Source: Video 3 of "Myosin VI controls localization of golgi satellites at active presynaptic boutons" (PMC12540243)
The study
The authors film Golgi satellites, small and simplified Golgi-related organelles, in cultured rat hippocampal neurons, and ask how they are distributed and transported in axons and what influences their movement.

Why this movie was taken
It shows satellites together with presynaptic boutons in a live, otherwise untreated neuron (16-17 days in vitro). Green is St3gal5-GFP, the Golgi satellite marker. Blue is mRuby, a cell fill that shows the shape of the transfected neuron and its boutons. Red is a pre-labelled synaptotagmin antibody, given for 30 min and then replaced with antibody-free medium before filming; its uptake marks active boutons. The antibody was applied to the whole culture, so red need not lie on the blue cell. The paper says such images come from the medial/distal axon; it does not identify each blue process in the frame. Single panel, single focal plane, 2 frames per second for 3 min; printed clock in min:s, 00:00 to 03:00. Scale bar 5 µm.

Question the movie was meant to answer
How do Golgi satellites behave along the axon over time, and how do their positions relate, if at all, to boutons with and without the red label?

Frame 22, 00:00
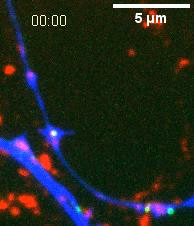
A mature hippocampal neuron keeps small Golgi-related organelles, the satellites, far from its soma, where they could modify glycans locally; their marker, St3gal5, is a sialyltransferase that makes the ganglioside GM3. In axons generally, kinesin and dynein carry such organelles along microtubules, and boutons are places where many cargoes pause. The movie asks whether satellites travel or stay put, and whether boutons with recent vesicle cycling hold them. The antibody reports that cycling because synaptotagmin's lumenal domain is exposed when a vesicle fuses, and bound antibody is then taken back in.

The thin process, with its narrow shafts and swellings, is probably the axon; the thicker one beside it could be a dendrite and may receive some of the labelled contacts. Satellites are few and compact. One sits in a swelling with short side projections, directly over the peak of its antibody label. Two lie about 1.5 µm apart at a larger antibody-positive swelling further along the thin process, the nearer one overlapping label. The thick process holds two: one near where it leaves the field, and a dimmer one close to the large labelled blob beside it. Another labelled swelling, above the projecting one, has no evident satellite, so activity and satellite presence do not match one to one. Much of the label lies off the filled cell, probably in boutons of untransfected neighbours. One frame cannot tell parked satellites from passing ones.

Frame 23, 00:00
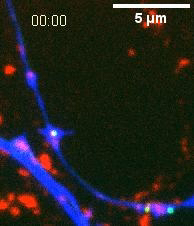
The satellites are already splitting into two behaviours: three hold their places while the one near the end of the thick process has moved on. The clock still reads 00:00, so this took under a second, probably a single 0.5 s step. A dimmer, blurred St3gal5 signal now lies about 1 µm further along, where the process leaves the field. If it is the same organelle, a motor has carried it outward at nearly 2 µm/s, toward the fast end of kinesin or dynein transport; the blur and dimming fit movement during the exposure or a slight loss of focus. The dimmer satellite beside the large labelled blob has shifted about 0.3 µm the other way, toward the labelled patch on the same process. Opposed movement in one process would be expected in a dendrite, whose microtubules run in both orientations (PMC12718633), but one step is too short to build on.

The satellite in the projecting swelling and the two at the larger antibody-positive swelling show at most a jitter-sized shift. That fits tethering or a motor pause, but half a second is too short to call them parked.

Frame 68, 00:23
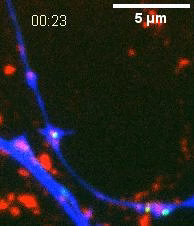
Motors carry a satellite along the thick process while those in the thin one barely travel. A bright St3gal5 spot enters the field at 00:17, slips past the large labelled patch by 00:18, almost stops beside the label just beyond it at 00:19–00:20, then runs on at about 1.2 µm/s. By 00:23 it is 5.5 µm from where it entered, an average near 0.9 µm/s, well within kinesin or dynein speeds and too directed for diffusion. The labelled sites slowed it for about a second at most. Earlier, until about 00:03, the dim satellite beside the labelled blob glided the opposite way at roughly 0.6 µm/s and was lost under the patch. Without knowing where the soma lies, the motors cannot be named, and this process may be a dendrite.

In the thin process, the outer satellite at the large labelled swelling crept about 0.35 µm toward the inner one between 00:04 and 00:15, then stopped near the label's edge. The one in the projecting swelling moved 0.2 µm off its label by 00:16 and came halfway back; the inner one stayed put. Such confined movement suggests loose tethering or brief, unproductive motor pulls. The synaptotagmin label is so constant in place and brightness that it may be one reference image laid under the movie; it marks the boutons but may not report changes in them.

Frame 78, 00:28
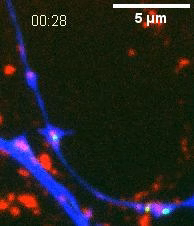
Motors finish the satellite's run along the thick process, and a second one soon travels the other way. The first almost stalls for a second, covering about 0.3 µm, then runs 1.4 µm in the next second and fades where the process leaves the field at 00:25. That stop-and-go on one heading strengthens the case for microtubule transport with brief motor detachments or obstacles. A dim signal lingers at that edge to the end of the interval, so it may have stopped just outside the field or focus. Between 00:26 and 00:27 a fainter satellite runs about 3 µm back toward the large labelled patch at roughly 2 µm/s. Because the lingering signal is still present meanwhile, this is probably a different organelle, and the thick process carries traffic in both directions.

In the projecting swelling of the thin process, the satellite creeps about 0.2 µm toward the lower shaft from 00:25 onward and now separates from the synaptotagmin label, so the two are probably distinct compartments sharing a swelling. This slow shift could be weak motor pulling against a tether. The two satellites at the larger labelled swelling hardly move.

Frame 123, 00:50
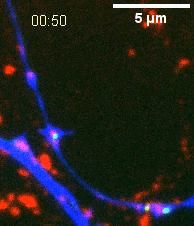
The three satellites in the thin process are now effectively parked for 22 s, long enough for a satellite at the thick-process speed to cross the whole field. The one in the projecting swelling moves slightly further toward the shaft by about 00:31–00:35, then comes back, ending 0.1–0.2 µm nearer its synaptotagmin label. The earlier creep was therefore not the start of a departure. This back-and-forth fits an organelle jiggling on a loose tether, or opposing motors that cancel out, better than steady one-way pulling, though the shifts are close to the resolution limit.

The two satellites flanking the larger labelled swelling stay about 1.2 µm apart, so neither enters nor leaves it. The labelled swelling above still holds no visible satellite and none passes through, so recent vesicle cycling alone does not seem sufficient to recruit one. The thick process shows no clear new run, suggesting that transport there is intermittent. The synaptotagmin pattern is unchanged.

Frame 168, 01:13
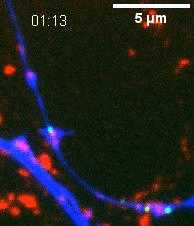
The thin process now carries a satellite of its own along nearly its whole visible length, in a run broken by two pauses. A faint St3gal5 spot enters from the upper end at 00:58 and passes both upper labelled sites at about 3 µm/s. It slows just beyond the second and stops at 01:01 on a slight, nearly unlabelled widening of the shaft. After almost 5 s it restarts, passes through the projecting swelling without stopping although a satellite already sits there, and covers about 9 µm at roughly 2.5 µm/s. At 01:09 it stops again on the lower shaft, about 1.6 µm short of the inner satellite at the large labelled swelling, and is still there at 01:13. This is fast, saltatory motor transport; synaptotagmin label neither stopped it nor was needed for its first pause.

The satellite in the projecting swelling is less firmly held than "parked" implied. It moves about 0.45 µm toward the upper shaft, overlapping the label around 00:58–01:01 and ending on its far side. At roughly 0.02 µm/s on average, this is far slower than motor transport and fits weak or opposed pulling on a loose tether. At the large swelling the outer satellite swings about 0.3 µm outward between 01:01 and 01:10, while the inner one stays fixed.

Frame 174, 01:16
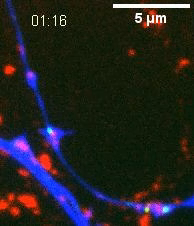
A satellite in the thin process has left its pause and is moving toward the large synaptotagmin-labelled swelling, which shows that a stationary satellite can be re-engaged by transport. The faint St3gal5 spot on the lower shaft holds still until about 01:14. It then advances roughly 0.5 µm and ends a little over 1 µm short of the nearer flanking satellite. Covering that distance in 1–1.5 s gives about 0.3–0.5 µm/s, slower than the thick-process run but in the range of motor transport. Its signal looks smeared along the shaft, probably because it is dim and moving. Whether the swelling will hold it is still open.

The satellite beyond the swelling edges about 0.1–0.15 µm toward it, close to the resolution limit, while the nearer one stays put. In the projecting swelling, the satellite has stopped its climb and remains just past the label, as expected for loosely confined motion. The synaptotagmin pattern is unchanged.

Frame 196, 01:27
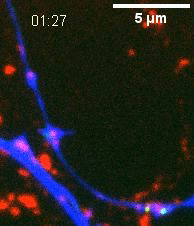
The travelling satellite goes straight through the large labelled swelling, so this bouton did not capture it. It speeds up from about 0.5 to nearly 3 µm/s, passes the inner satellite at 01:17 and emerges beyond the outer one at 01:18, leaving the field within the next step. A bouton with recent vesicle cycling and two satellites already inside can therefore be crossed in about 1.5 s by a cargo on an engaged motor.

The two local satellites stay behind. The outer one moves about 0.25 µm inward by 01:23, onto the edge of the synaptotagmin label, then eases back slightly. Its gap to the nearly fixed inner satellite narrows from about 1.2 to 1.05 µm. A slow shift with a partial return suggests loose confinement near the bouton, rather than a motor run.

The thick process carries two faint, fast satellites in opposite directions: one toward the large labelled patch at about 01:16 and one away from it at 01:23–01:24, each at roughly 3–4 µm/s.

In the projecting swelling, the satellite holds until about 01:23, slips back roughly 0.2 µm by 01:25 and abruptly dims at 01:26. By 01:27 only a faint, diffuse St3gal5 signal remains beside the label. It has most likely tilted or moved out of focus, since no spot appears on either adjoining shaft, though a fast departure is not excluded.

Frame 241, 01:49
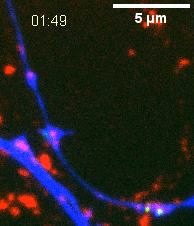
Both processes carry fast satellites again while the outer satellite at the large labelled bouton is drawn further in. In the thin process a faint St3gal5 spot leaves the large bouton at about 01:31 and travels to the upper end of the field by 01:39. It runs at about 2 µm/s, slows for a couple of seconds at the projecting swelling and briefly again beside the upper labelled swelling, then speeds on. Slowing at both labelled swellings fits brief capture or crowding there, but neither stopped it for long. It heads opposite to the carrier that crossed here at 00:58–01:18, so this process supports fast transport both ways. In the thick process another satellite crosses toward the large labelled patch at 01:38–01:39, at 4–5 µm/s if it is one organelle.

The outer satellite moves roughly 0.2 µm inward between about 01:30 and 01:38, then holds. Its St3gal5 signal now overlaps synaptotagmin label, and its gap to the fixed inner satellite falls from about 1.05 to 0.8 µm. This looks like slow net drift between pauses, perhaps brief motor pulls or a shifting tether. Overlap in a single plane does not show contact with the vesicle compartment.

In the projecting swelling, faint, diffuse St3gal5 signal lingers along one side. This favours a satellite still present but out of focus over one that left quickly, though its identity is uncertain.

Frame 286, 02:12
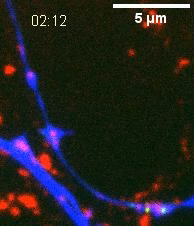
The large labelled bouton now holds a passing satellite for several seconds. A St3gal5 spot enters from beyond it at about 01:57, slows, passes the outer satellite at 02:00 and stops among the label, close against the inner one, from 02:01 to about 02:08. It then emerges on the lower shaft and by 02:12 has paused again about 1 µm short of the inner satellite. A bouton can therefore stop a carrier temporarily, although this one let another cross without a halt at 01:17. The inner satellite is so close that one plane cannot show whether they touched.

Other carriers do not stop there for long. A fainter satellite approaches from the same side at about 02:04; a similarly faint one leaves the bouton at about 02:08 and runs up the thin process at 2–3 µm/s, reaching its upper part by 02:12. In the thick process a clear one crosses the field toward the large labelled patch between 02:07 and 02:10, at about 3 µm/s.

The outer satellite backs out about 0.25 µm between 01:49 and 02:12, so its inward move was reversible, which favours a loose tether or opposed motors. In the projecting swelling, the diffuse St3gal5 signal sharpens around 02:01–02:07 and then fades, as expected for a resident satellite drifting through focus. The labelled swelling above holds no satellite.

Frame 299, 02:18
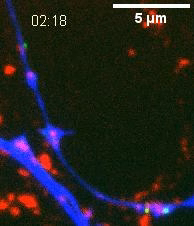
Motors now carry a satellite along almost the whole visible thin process, the clearest unbroken run so far. It is the one that came through the large labelled bouton and paused on the lower shaft at 02:11–02:12. It starts abruptly at about 3 µm/s and covers about 13 µm in roughly 6 s, averaging a little over 2 µm/s. It slows to 0.7–1 µm/s at the projecting swelling around 02:15–02:16, then regains about 3 µm/s. By 02:18 it is beside the uppermost labelled site.

That is sustained, fast microtubule transport, but kinesin or dynein cannot be assigned without knowing where the soma lies. The satellite passes two labelled swellings without stopping; the slowing at the projecting one could be crowding, a narrower path or a brief hesitation. Synaptotagmin label therefore does not make a bouton an obligatory stop, even for an organelle that another labelled bouton held seconds earlier. It heads the opposite way to the carrier of 00:58–01:18. If the microtubules are uniformly oriented, as in a typical axon (PMC12718633), kinesin and dynein probably both carry satellites here.

Meanwhile the outer satellite at the large swelling edges another 0.15 µm outward, while the inner one stays put, so transport and confinement coexist in one process.

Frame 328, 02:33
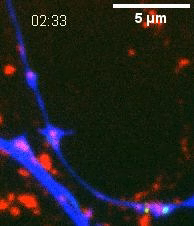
The fast satellite completes its run: it moves on from the uppermost labelled site at once and leaves the field at 02:19–02:20, still at about 2–3 µm/s. The uppermost site did not hold it, and motor transport carried it right through.

With that carrier gone, the thin process returns to confinement. The outer satellite at the large labelled swelling stops its outward drift and, with the inner one, holds to within about 0.1 µm. Their gap is again about 1.2 µm, as in the first half-minute, so the outer one's excursion was reversible, which favours a loose tether.

In the projecting swelling, diffuse St3gal5 signal brightens again around 02:27–02:30 and shifts from one side toward the lower end, as expected for a resident satellite drifting through focus; a dim passing one is not excluded.

The thick process receives a new satellite from about 02:30. It enters from the end where the 00:17–00:25 carrier left and heads the opposite way, toward the large labelled patch, covering about 1 µm by 02:33. Its dim signal is stretched along the process, so it may be an elongated satellite or two travelling together.

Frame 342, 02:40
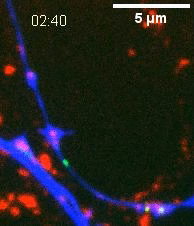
The projecting swelling releases a satellite to transport, so its confinement there was reversible. The faint St3gal5 signal brightens low in the swelling by 02:36, is a compact spot at its exit at 02:39, and at 02:40 lies about 1 µm down the shaft, with none left behind. It is probably the long-term resident returning to focus and engaging a motor, at about 1 µm/s, though a new arrival from another plane is possible.

It heads opposite to the fast 02:12–02:19 run, and the same way as the 00:58–01:18 carrier. If this is an axon, where microtubules are typically uniformly oriented (PMC12718633), both kinesin and dynein probably carry satellites here.

In the thick process, the stretched satellite keeps a steady course toward the large labelled patch, covering about 4.5 µm at roughly 0.65 µm/s and reaching the patch's lower edge by 02:40. That is several times slower than the carriers that crossed on the same heading at 01:38 and 02:08, so cargo in one direction does not move at one speed. At the far bouton, the outer satellite drifts inward about 0.25 µm, again onto the label, another swing in its confined movement.

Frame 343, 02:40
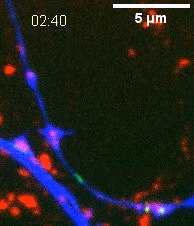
The satellite released from the projecting swelling is now in full processive transport: its St3gal5 spot advances about 1.4 µm down the lower shaft in what is probably a single 0.5 s step. That is about 2.8 µm/s, up from roughly 1 µm/s as it left the swelling. Its signal is stretched along the shaft and dimmer, probably smeared by movement during the exposure. Shedding a tether or an opposing motor could explain the speed-up, though one step cannot tell which. The speed approaches the fastest stretches, about 3 µm/s, of the earlier runs in both directions along this process. About 5 µm remains before the large labelled bouton.

In the thick process, the stretched satellite slides further under the large labelled patch, where overlap with the label blurs its exact position. The two satellites at the far bouton do not change.

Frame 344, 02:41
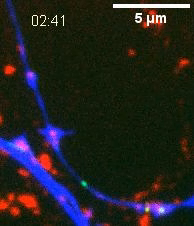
The released satellite brakes sharply on the bare lower shaft, so its fast run is already breaking into steps. Its St3gal5 spot moves only about 0.45 µm, or roughly 0.9 µm/s if this is one 0.5 s step, against about 2.8 µm/s before. The earlier smear has become a compact, brighter spot near the smear's leading end, as expected if the satellite had almost reached this position and then slowed or paused.

No distinct synaptotagmin label or swelling marks this site, so a labelled bouton is not needed to slow a carrier. The motor may have detached briefly, met an obstacle or been opposed by another motor; one step cannot tell which. About 4.5 µm remains to the large labelled bouton, whose two satellites hold still.

In the thick process, the stretched satellite passes the large labelled patch: its St3gal5 signal now lies across the patch and extends beyond it, on the same heading as before. The label does not stop it.

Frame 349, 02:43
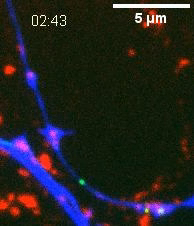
The released satellite has stopped its fast run and is now paused on the bare lower shaft, so the braking at 02:41 was the start of a real pause. Over about 2–2.5 s its St3gal5 spot stays compact and slides back only 0.15–0.2 µm toward the projecting swelling, under 0.1 µm/s. The slip is small but in the same direction throughout, as expected if the motor let go and an opposing one pulls weakly, or if the satellite relaxes on an elastic tether. It is far too slow for a true reversal. The pause has no labelled bouton at its site, so local track or motor conditions can hold a satellite, at least briefly.

In the thick process, the stretched satellite has cleared the large labelled patch and nears the field edge, still moving slowly. Its path joins without a break to the one below the patch, so this is one organelle, or one linked group, that passed a labelled site without being held. The two satellites at the far bouton are essentially unchanged.

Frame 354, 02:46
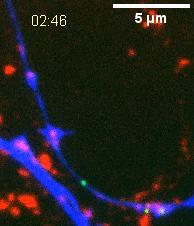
The released satellite stays paused on the bare lower shaft, and its small backward slip is now undone. Its St3gal5 spot edges about 0.1–0.15 µm toward the large labelled bouton over roughly 2.5 s, around 0.05 µm/s, far below a motor run. The pause has therefore lasted about 5 s. Small movement in both directions weakens the idea that an opposing motor was steadily pulling it back, and better fits an organelle jiggling on a loose attachment to the track, or motors in near balance. This resembles the confinement seen at the boutons, yet occurs without a swelling or distinct synaptotagmin label.

In the thick process, the stretched satellite slides to the field edge by about 02:44 and disappears there by 02:46. Because its signal shrinks against the edge on an unchanged heading, it has almost certainly travelled out of view, ending a crossing of about 8 µm in some 15 s. The two satellites at the far bouton shift by no more than jitter.

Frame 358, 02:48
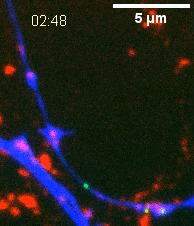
The released satellite may be starting to leave its pause on the bare lower shaft, still heading toward the large labelled bouton. Its St3gal5 spot barely moves until about 02:47, then advances roughly 0.2 µm by 02:48. If that was a single 0.5 s step, the speed is about 0.4 µm/s: faster than the preceding creep, but well below the 2.8 µm/s it reached earlier. The hold therefore lasted about 6 s. Motors on the original heading probably regained a grip, or a tether slackened. One short step cannot separate a restarted run from a larger jiggle, so the near-balance reading of 02:46 still stands. The spot stays compact, as expected for such a small displacement.

The two satellites at the far bouton stay within jitter, and no St3gal5 spot is distinct in the thick process or the projecting swelling.

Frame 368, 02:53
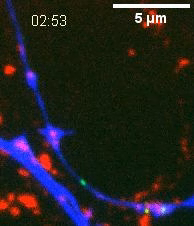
The released satellite does not restart its run. It shuttles back and forth on the bare lower shaft, so the 02:48 step was not the departure it hinted at. Its St3gal5 spot advances about 0.4 µm toward the large labelled bouton by 02:49 and holds to 02:50. It then retreats about 0.55 µm by 02:51, moves forward 0.3 µm by 02:52, and falls back 0.45 µm by 02:53, ending about 0.3 µm behind its 02:48 position.

These excursions are larger than the earlier jiggle and reach roughly 0.5–0.7 µm/s, slow but motor-like speeds. Such repeated reversals now favour kinesin and dynein alternately winning on one organelle over simple detachment, and revive the opposing-motor idea played down at 02:46. In a reconstituted system, vesicles carrying only dynein and a kinesin-3 pause while the motors pull against each other (PMC10662051). A satellite recoiling on an elastic tether after failed pulls could look similar. The slight stretch of the spot along the shaft at 02:53 fits movement during exposure.

The two satellites at the far bouton stay near their places, so this contest is confined to the carrier and its track.

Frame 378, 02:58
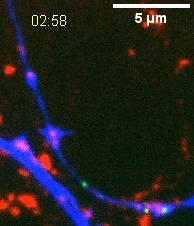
The released satellite remains caught on the bare lower shaft, but its shuttling is dying down. Its St3gal5 spot edges about 0.1 µm toward the large labelled bouton by 02:54, slips back roughly 0.2 µm by 02:55 and recovers about 0.25 µm by 02:56. It then holds to within about 0.05 µm until 02:58, a net advance of under 0.2 µm. The spot is again round and compact, as expected when it barely moves during an exposure.

Smaller swings ending in a hold could mean opposing motors have reached a stalemate or let go, or that a tether is settling. The fading weakens the case for an ongoing kinesin–dynein contest without excluding it. The satellite has now been held for about 17 s, over 4 µm short of the bouton, so a prolonged stop does not require a labelled swelling.

The two satellites at that bouton shift by no more than about 0.1 µm, and the synaptotagmin pattern is unchanged.

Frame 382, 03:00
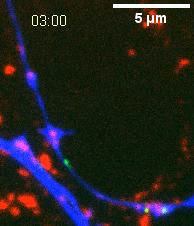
The released satellite breaks out of its roughly 18 s hold and reverses, running back toward the projecting swelling it came from. Its St3gal5 spot slips about 0.15 µm that way, holds until 02:59, then covers about 0.7 and 1.0 µm in two successive steps, roughly 1.4 then 2 µm/s. It stretches along the shaft as it speeds up, as expected from movement during exposure, and ends about 1 µm short of the swelling.

This sustained, accelerating reversal is hard to explain by elastic recoil or jiggle. It restores the opposing-motor reading that I weakened at 02:58: if the microtubules are uniformly oriented, as in a typical axon, this one organelle probably carries both kinesin and dynein, and the pause was where control switched. Purified dynein and kinesin-3 on one vesicle are enough to produce such pauses and reversals without added regulators (PMC10662051). The movie ends before showing whether the swelling recaptures it.

The two satellites at the far bouton do not change, and the switch needed no labelled bouton at its site. In the thick process a faint St3gal5 spot appears partway along in the last two seconds, too briefly to read.

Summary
A hippocampal neuron moves Golgi satellites along a thin process, probably its axon, in fast runs both ways while keeping others confined for minutes. At 00:00 one satellite sits on the synaptotagmin label of a projecting swelling and two lie at a larger labelled bouton. The inner of these stays fixed for three minutes. The outer one wanders by a few tenths of a micrometre, onto the label by 01:49, back out by 02:18 and in again by 02:40, as expected for a loose tether or balanced motors.

Other satellites travel. One crosses the thin process at up to 3 µm/s from 00:58 to 01:18, with two 5 s pauses on the shaft, and passes straight through the large bouton. A faint one returns the other way at 01:31–01:39. Another enters from beyond the large bouton at 01:57, halts inside it for about 7 s, then covers some 16 µm from 02:12 to 02:19. From 02:36 a satellite, probably the long-term resident, leaves the projecting swelling, reaches 2.8 µm/s, stalls on bare shaft for roughly 18 s, then reverses by 03:00. The thick process, perhaps a dendrite, carries satellites both ways, including a bright one at 00:17–00:25 and a slow, stretched one at 02:30–02:45.

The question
The movie answers this partly. Satellites are either confined or in fast, saltatory, bidirectional transport, and one probably switches between the two. The longest-held ones sit at labelled boutons, and one carrier stopped inside such a bouton (02:01–02:08), so boutons can retain satellites. In the same kind of neuron, amphisomes preferentially stop at synaptotagmin-labelled boutons (PMC6884526). Label is not sufficient: a carrier crossed the same bouton in about 1.5 s (01:17), and the labelled swelling above the projecting one held none for more than a moment. Nor is label required: satellites paused on nearly unlabelled shaft at 01:01–01:06 and 02:41–02:59. With a handful of satellites, one focal plane and no clear unlabelled bouton, whether activity biases stopping remains open. The label is so constant that it may be a single reference image, so its stability says nothing about activity during the movie.

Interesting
First, one satellite stalls, shuttles and then reverses at about 2 µm/s (02:41–03:00). It may carry both motors, with control switching during the pause; purified dynein and kinesin-3 on one vesicle suffice for such reversals (PMC10662051). I am confident of the reversal and moderately confident of the mechanism. Acute inhibition of kinesin or dynein, with microtubule polarity mapped by EB3 comets, would test it.

Second, the same labelled bouton lets one carrier through at 01:17 and holds another at 02:01–02:08, travelling the opposite way. Stopping may depend on the motor in use, on momentary activity that earlier antibody uptake does not report, or on chance. This is a guess from two events. Calcium imaging during satellite tracking, with stimulation or tetrodotoxin, would test it.

Third, two satellites about 1 µm apart at one bouton differ in mobility: the inner is nearly fixed, while the outer swings reversibly. They may have different anchors, such as actin, ER or a microtubule end, or the inner one might lie in an adjacent process. The difference is clear, its cause speculative. Brief latrunculin treatment and correlative electron microscopy could separate these options.

